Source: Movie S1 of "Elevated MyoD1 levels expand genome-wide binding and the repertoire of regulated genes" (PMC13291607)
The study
The authors use C2C12 mouse myoblasts, which on serum withdrawal differentiate and fuse into multinucleated myotubes. They raise the level of the muscle transcription factor MyoD1 with a doxycycline (dox)-inducible transgene and ask how this changes gene regulation and differentiation.

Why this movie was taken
It compares living cultures of one line, C2C12 iMyoD1 (a polyclonal population carrying dox-inducible, Halo-tagged MyoD1), after 144 h of differentiation. Top panel: no dox control (endogenous MyoD1 only). Bottom panel: +dox, given from the onset of differentiation. Both are label-free phase contrast, 4x objective, so there are no fluorescent markers; grey levels show cell outlines and texture only. Playback is stated to be real time; no clock is printed and the exact frame interval is not given. Many frames in the file are repeats. Scale bar (white, bottom right) 200 µm. The title and caption text are static.

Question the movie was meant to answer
How do the cultures look and behave over a short real-time recording, and does this differ with and without dox?

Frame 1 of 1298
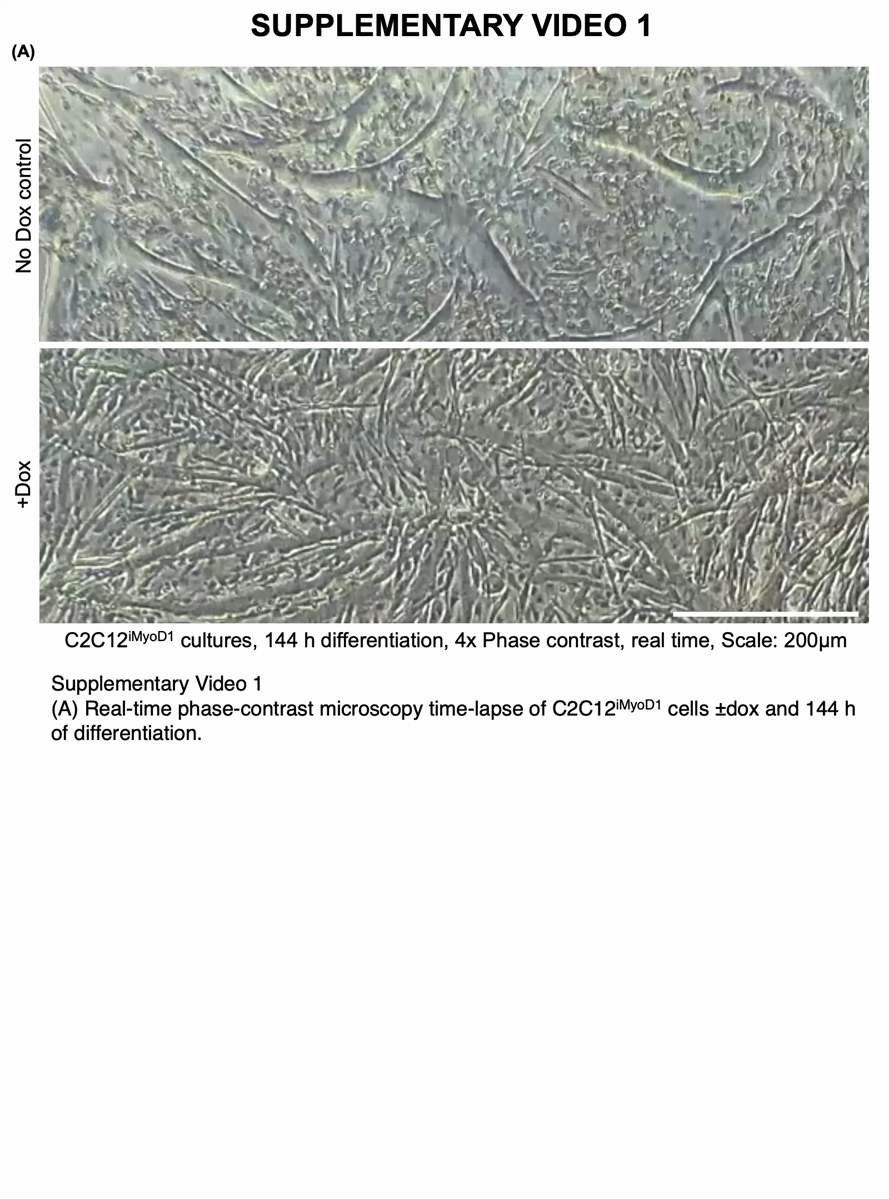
Both cultures are six days into muscle differentiation. After serum withdrawal, C2C12 myoblasts leave the cell cycle, and MyoD1, working with myogenin and MEF2, switches on genes for fusion, sarcomeres and calcium handling. Cells then align, fuse through myomaker and myomerger, and build myofibrils. In other work, mature C2C12 myotubes can twitch spontaneously when membrane excitation releases calcium from the sarcoplasmic reticulum. Real-time recording can catch such twitches, so the comparison asks whether extra MyoD1 changes working physiology as well as shape.

Without dox, differentiation looks patchy: long, smooth-edged myotubes, some broad and curved, run between wide areas of small rounded or flat cells, probably unfused myoblasts, reserve cells and some dying cells. With dox, slender elongated cells pack nearly the whole field, aligning in bundles and fanning out from shared foci, with fewer open areas between them. This suggests that extra MyoD1 committed more of the population to the muscle programme, although local cell density could contribute. The thinner profiles do not establish more fusion; early commitment could yield many small myotubes or unfused myocytes, and nuclei cannot be counted reliably here. Sarcomeres are not resolved either, and a single frame cannot show whether either culture contracts.

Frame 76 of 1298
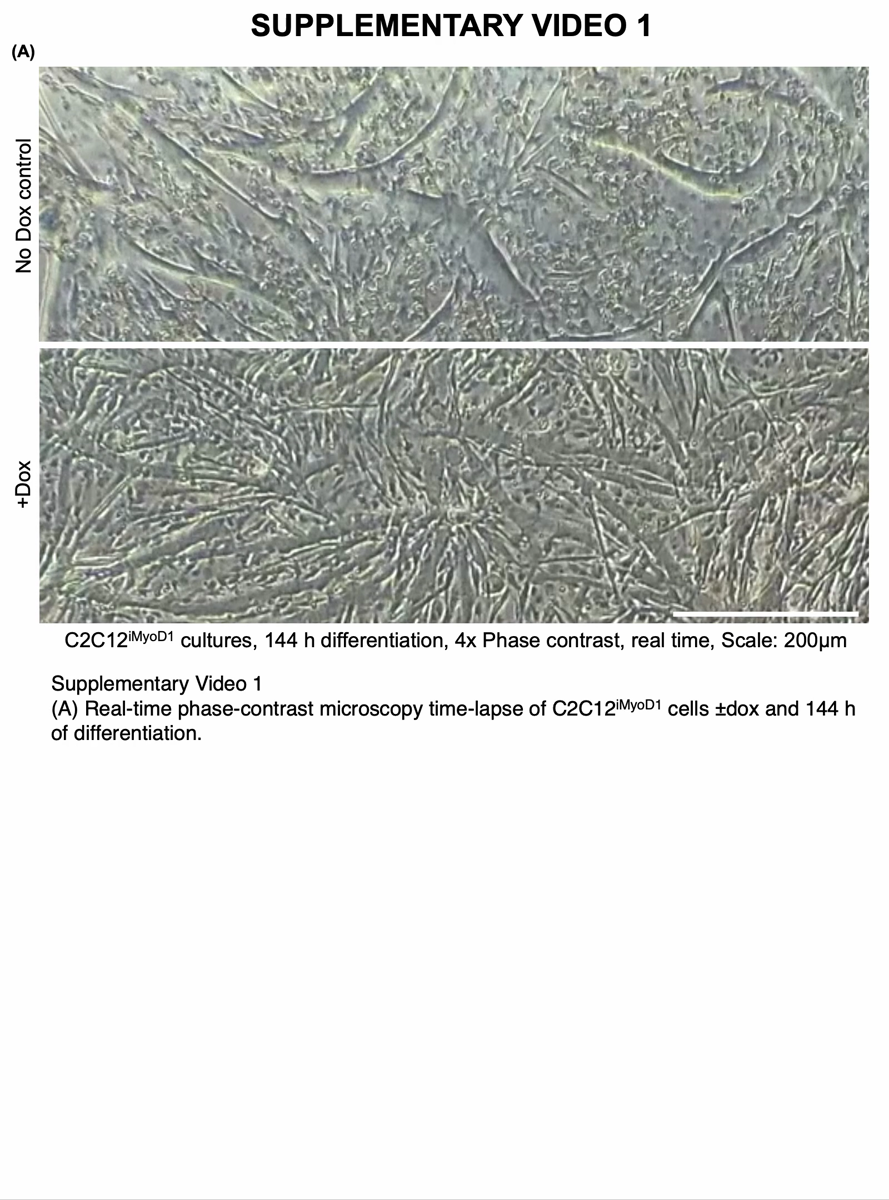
The dox-treated culture contracts, while the control stays still. With dox, cells in several bundles are already pulled out of place at the start, relax by about frame 16, then jerk back together near frame 34 and again near frame 70. A long straight cell strung between two bundles, about 200 µm from the shared focus, is carried sideways by about 2 µm, and bundles several hundred micrometres away on the other side of the focus move at nearly the same moment but in other directions. A shift of the dish or lens could not do that, so cells are shortening and dragging their neighbours.

Each jerk is complete within about three frames and the return is slower, as expected when calcium released from the sarcoplasmic reticulum activates myofibrils quickly and is then pumped back. The contraction near frame 34 relaxes only partly before the next one, so successive beats probably fuse. Phase contrast does not report calcium or voltage, so that mechanism is inferred. Without dox, the broad myotubes hold their edges and the small cells beside them are not tugged.

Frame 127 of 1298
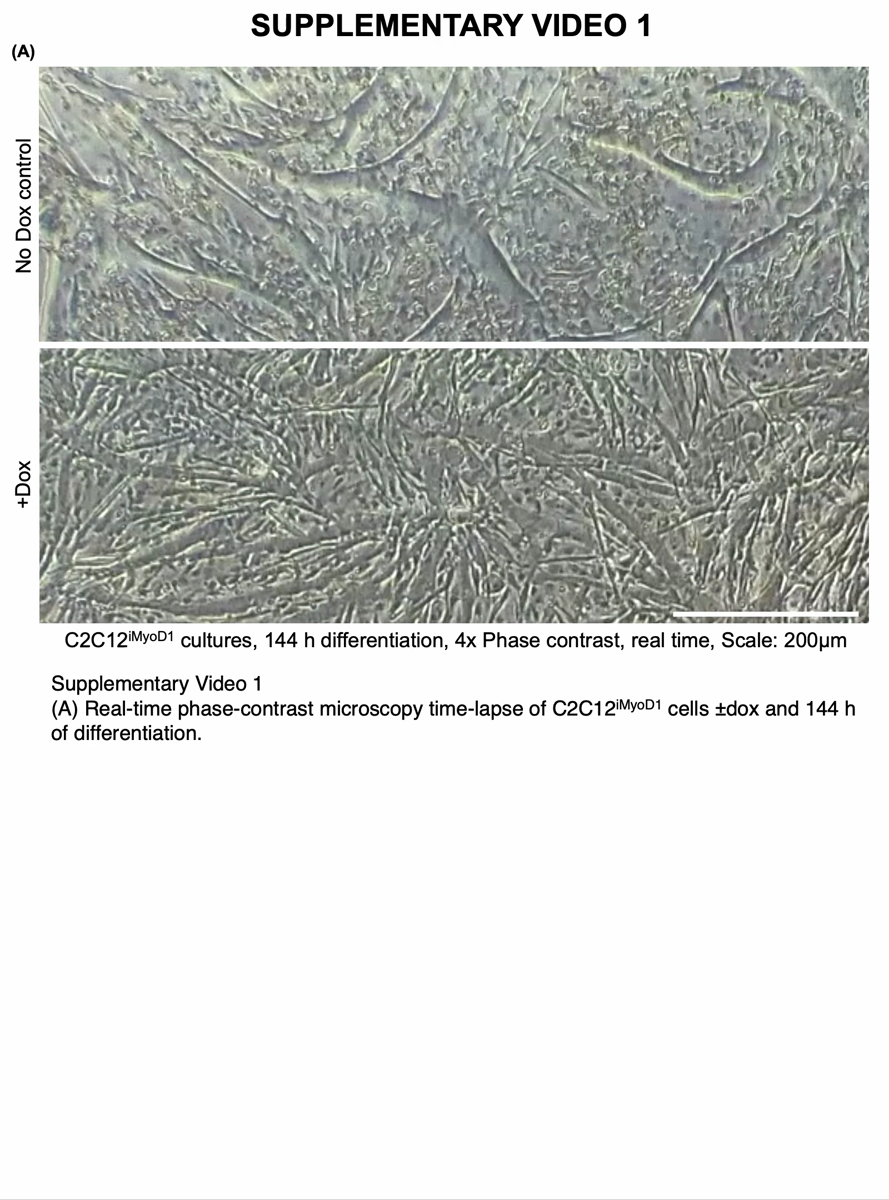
The dox-treated bundles beat once more in this interval. They finish relaxing from the previous contraction, jerk again near frame 97, stay shortened for about 15 to 18 frames, and are back at rest by frame 127. The far bundles and the shared focus take part, so this is one coordinated event and not one cell twitching alone. Relaxation returns the cells to the same places, so the movement is elastic and reversible, unlike migration or detachment.

The synchrony needs some link between cells. Gap junctions are one candidate, since differentiating C2C12 cells make connexin 43 and pass dye between cells (PMC5457768). A branched myotube running through several bundles, or mechanical pulling from cell to cell, could also spread the contraction. The control myotubes show no matching movement, which suggests that by this stage only the culture with extra MyoD1 has both working contractile machinery and spontaneous excitation in this field.

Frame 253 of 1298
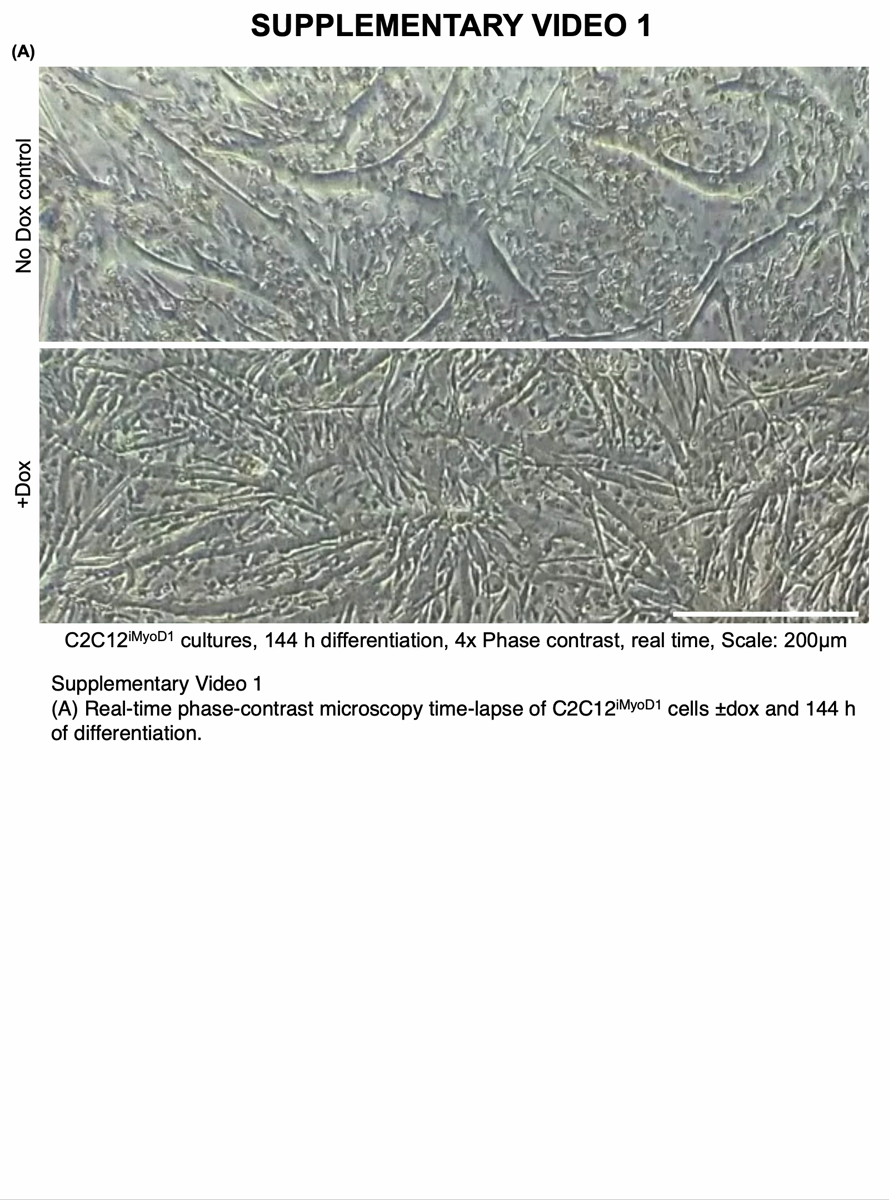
The dox-treated culture now beats repeatedly, with about five contractions starting near frames 133, 157, 199, 220 and 253, and the interval ends as the last is building. Each carries the active bundles about 1 to 2 µm and then lets them return. The intervals vary between roughly 20 and 40 frames, so the rhythm is irregular, which fits spontaneous firing better than a regular external pacer.

At frame 253 the far bundles are already most of the way through their movement, the cells on the near side of the focus are about halfway, and the focus has barely moved. The contraction therefore probably spreads from the far bundles toward the focus within a few frames, as a conducted excitation would, although slow mechanical transfer is possible. The control myotubes keep their edges and do not tug the rounded cells beside them. The dox difference is therefore in activity as well as organization.

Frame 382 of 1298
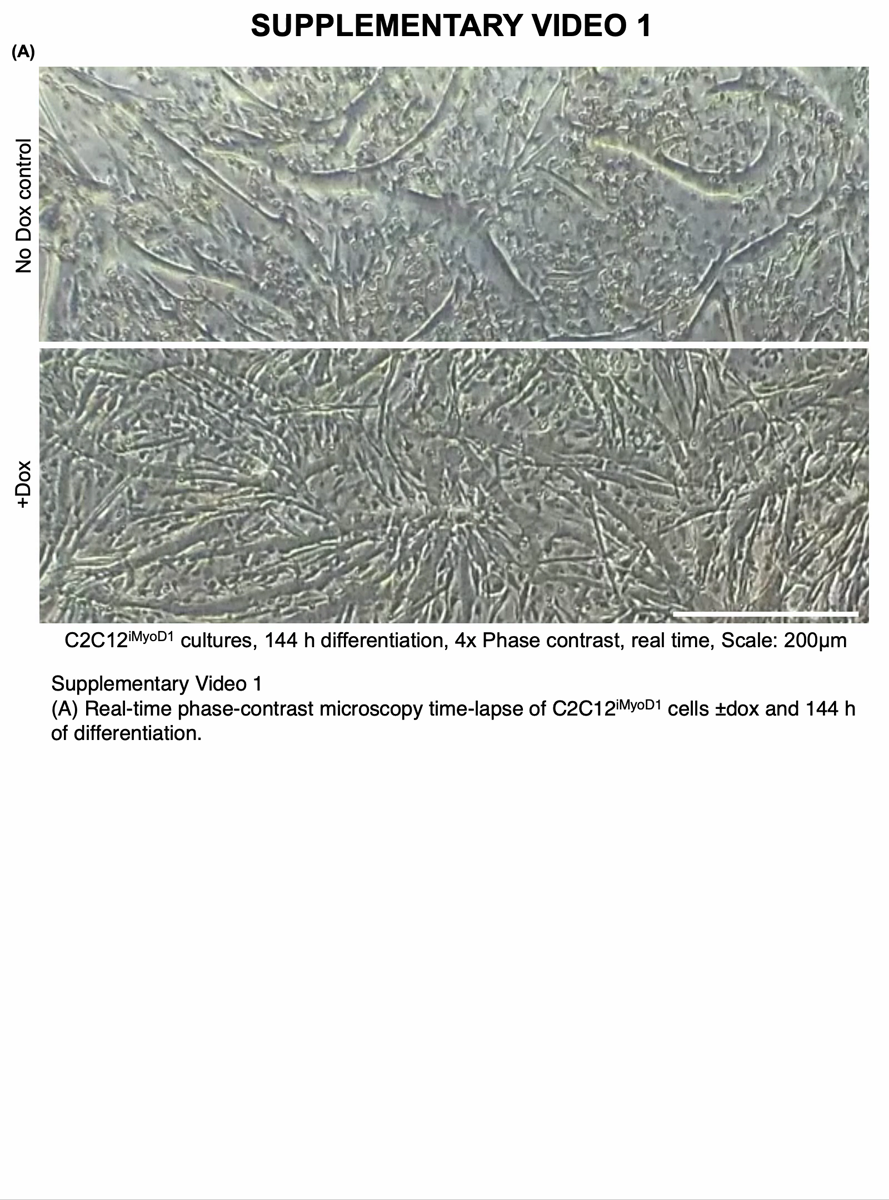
The dox-treated bundles keep beating, with three clear contractions near frames 286, 319 and 343, and are at rest again by frame 382. The movement does not spread evenly: cells near the strung straight cell move 1 to 2 µm, while the spokes that fan down from the shared focus move less than about 0.3 µm. Either only some cells are excited, or those spokes are held firmly enough to develop tension with little shortening.

The pulls also point in different directions. Cells beside the strung cell converge on a site about 100 µm beyond its end, while tissue on the other side of them is stretched by a comparable few per cent. That pairing is what a contracting group attached to slacker neighbours should produce. Every relaxation returns the cells to their starting positions, so adhesion is not failing. The control myotubes remain still throughout.

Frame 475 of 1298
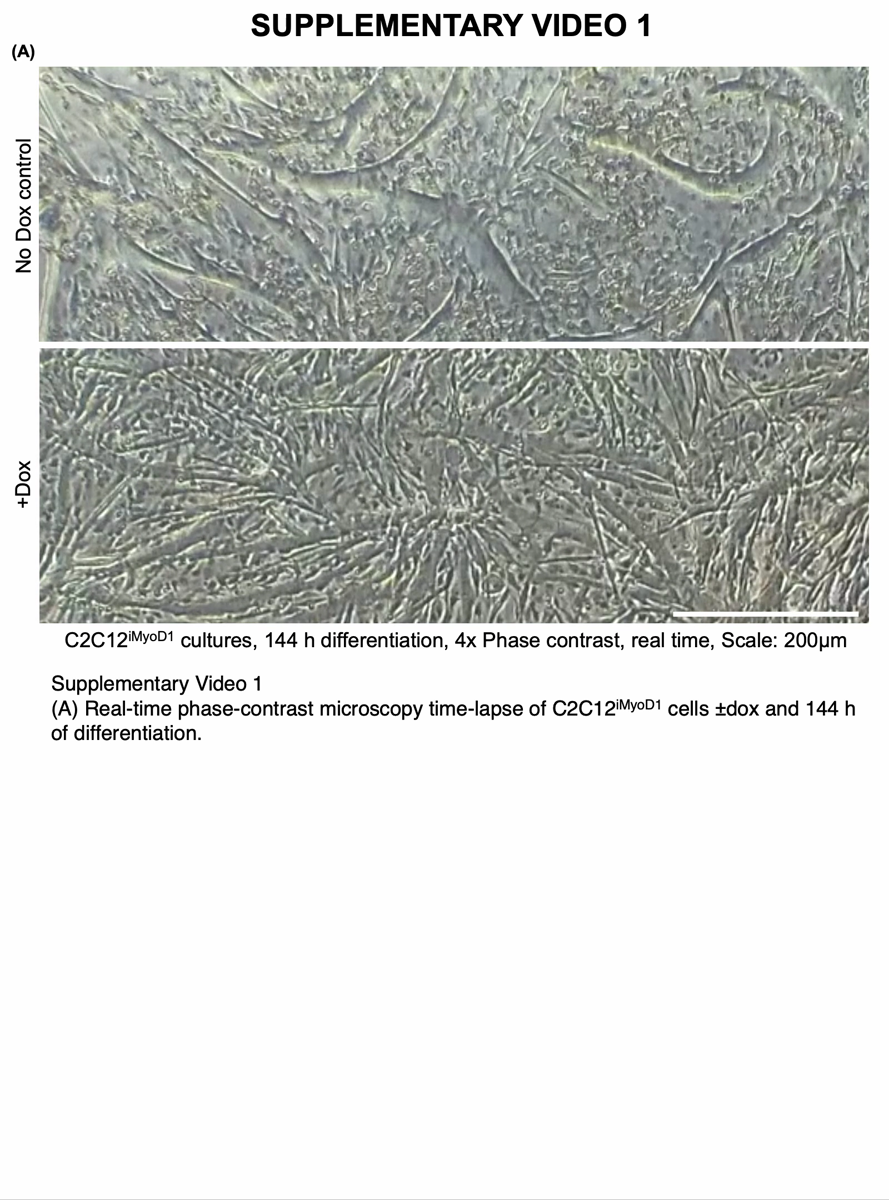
The dox-treated culture beats about four more times, near frames 391, 403, 442 and 472, and is fully contracted at frame 475, with the focus and both groups of bundles displaced together. The starts near 391 and 403 come close together, whereas others are 30 to 40 frames apart, so the firing is irregular but keeps recurring.

The contractions near 403 and 442 again appear first in the far bundles, and the focus follows a few frames later, at which point the far bundles may already be relaxing. The same order over successive beats points to a leading site that recruits the rest, although the cell that starts each beat cannot be identified and may lie outside the field. Without dox, the broad curved myotubes and their branched junction keep their outlines. Being large and multinucleated is therefore not enough here to produce spontaneous contraction.

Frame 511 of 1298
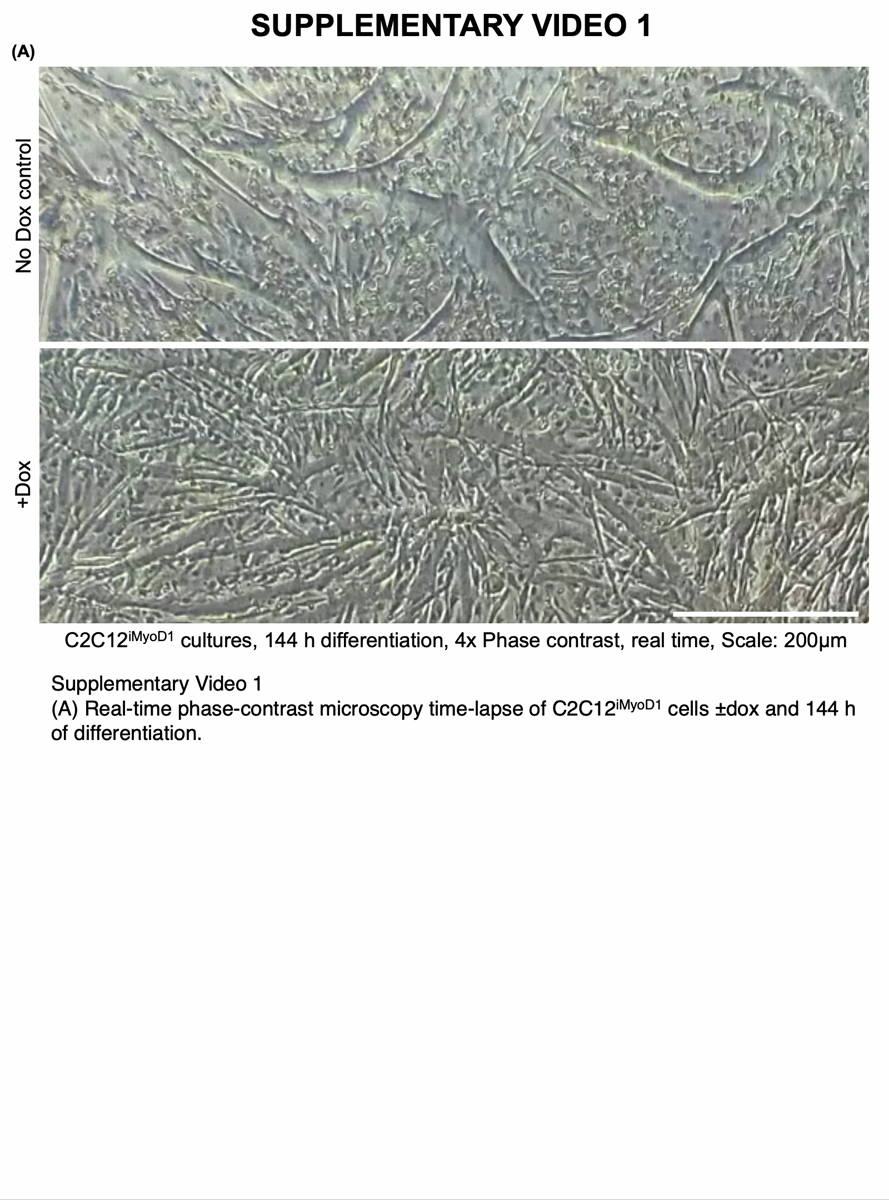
The dox-treated bundles make one contraction in this short interval, beginning near frame 496. The far bundles are most of the way through their movement while the focus has hardly started. By frame 511 the order is visible in relaxation too: the far bundles have largely returned, whereas cells near the strung straight cell are still about halfway displaced.

A region that contracts first and relaxes first fits a travelling excitation with a similar contraction time in each place. If the far bundles were simply pulling passive cells, those cells should recoil as soon as the pull ended, so the delay suggests that the near side contracts actively, although viscous drag could also slow its return. The control myotubes and their branched junction stay put, and the small cells beside them are not tugged.

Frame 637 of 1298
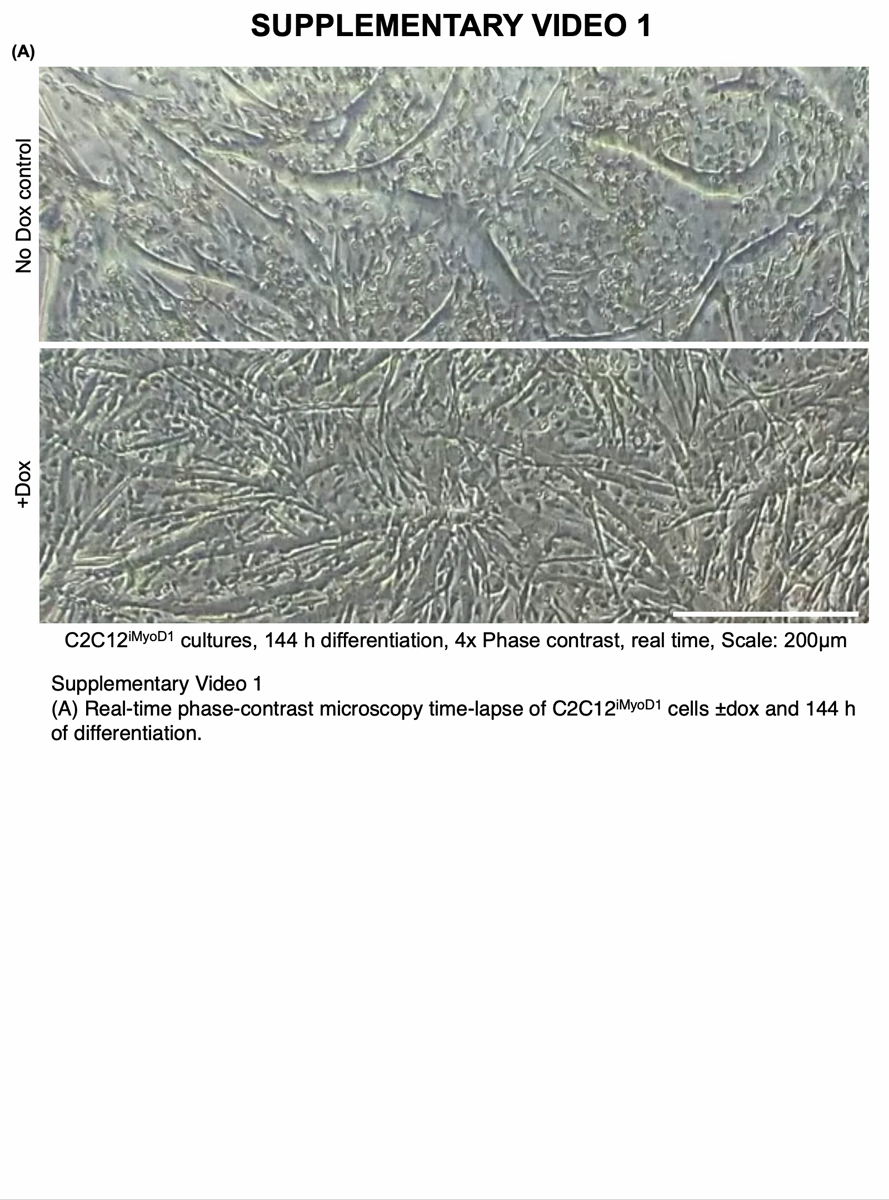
The dox-treated culture continues to beat through the midpoint of the recording, with about four contractions near frames 535, 571, 595 and 634, and at frame 637 the far bundles are relaxing ahead of the near ones. The displacements are as large as earlier, with no sign of fatigue or of cells pulling loose.

This is unusual for the cell type. In other work, C2C12 myotubes in conventional culture rarely contract strongly on their own, and untrained ones seldom have regular sarcomeres (PMC4650824). The still control resembles that usual state. The dox-treated cells probably have functional myofibrils, excitation-contraction coupling and some spontaneous depolarization by 144 h, which suggests that extra MyoD1 speeds maturation as well as commitment. Sarcomeres are not resolved, so this is inferred from movement. Repeated frames limit the timing but cannot create motion that runs in different directions and returns.

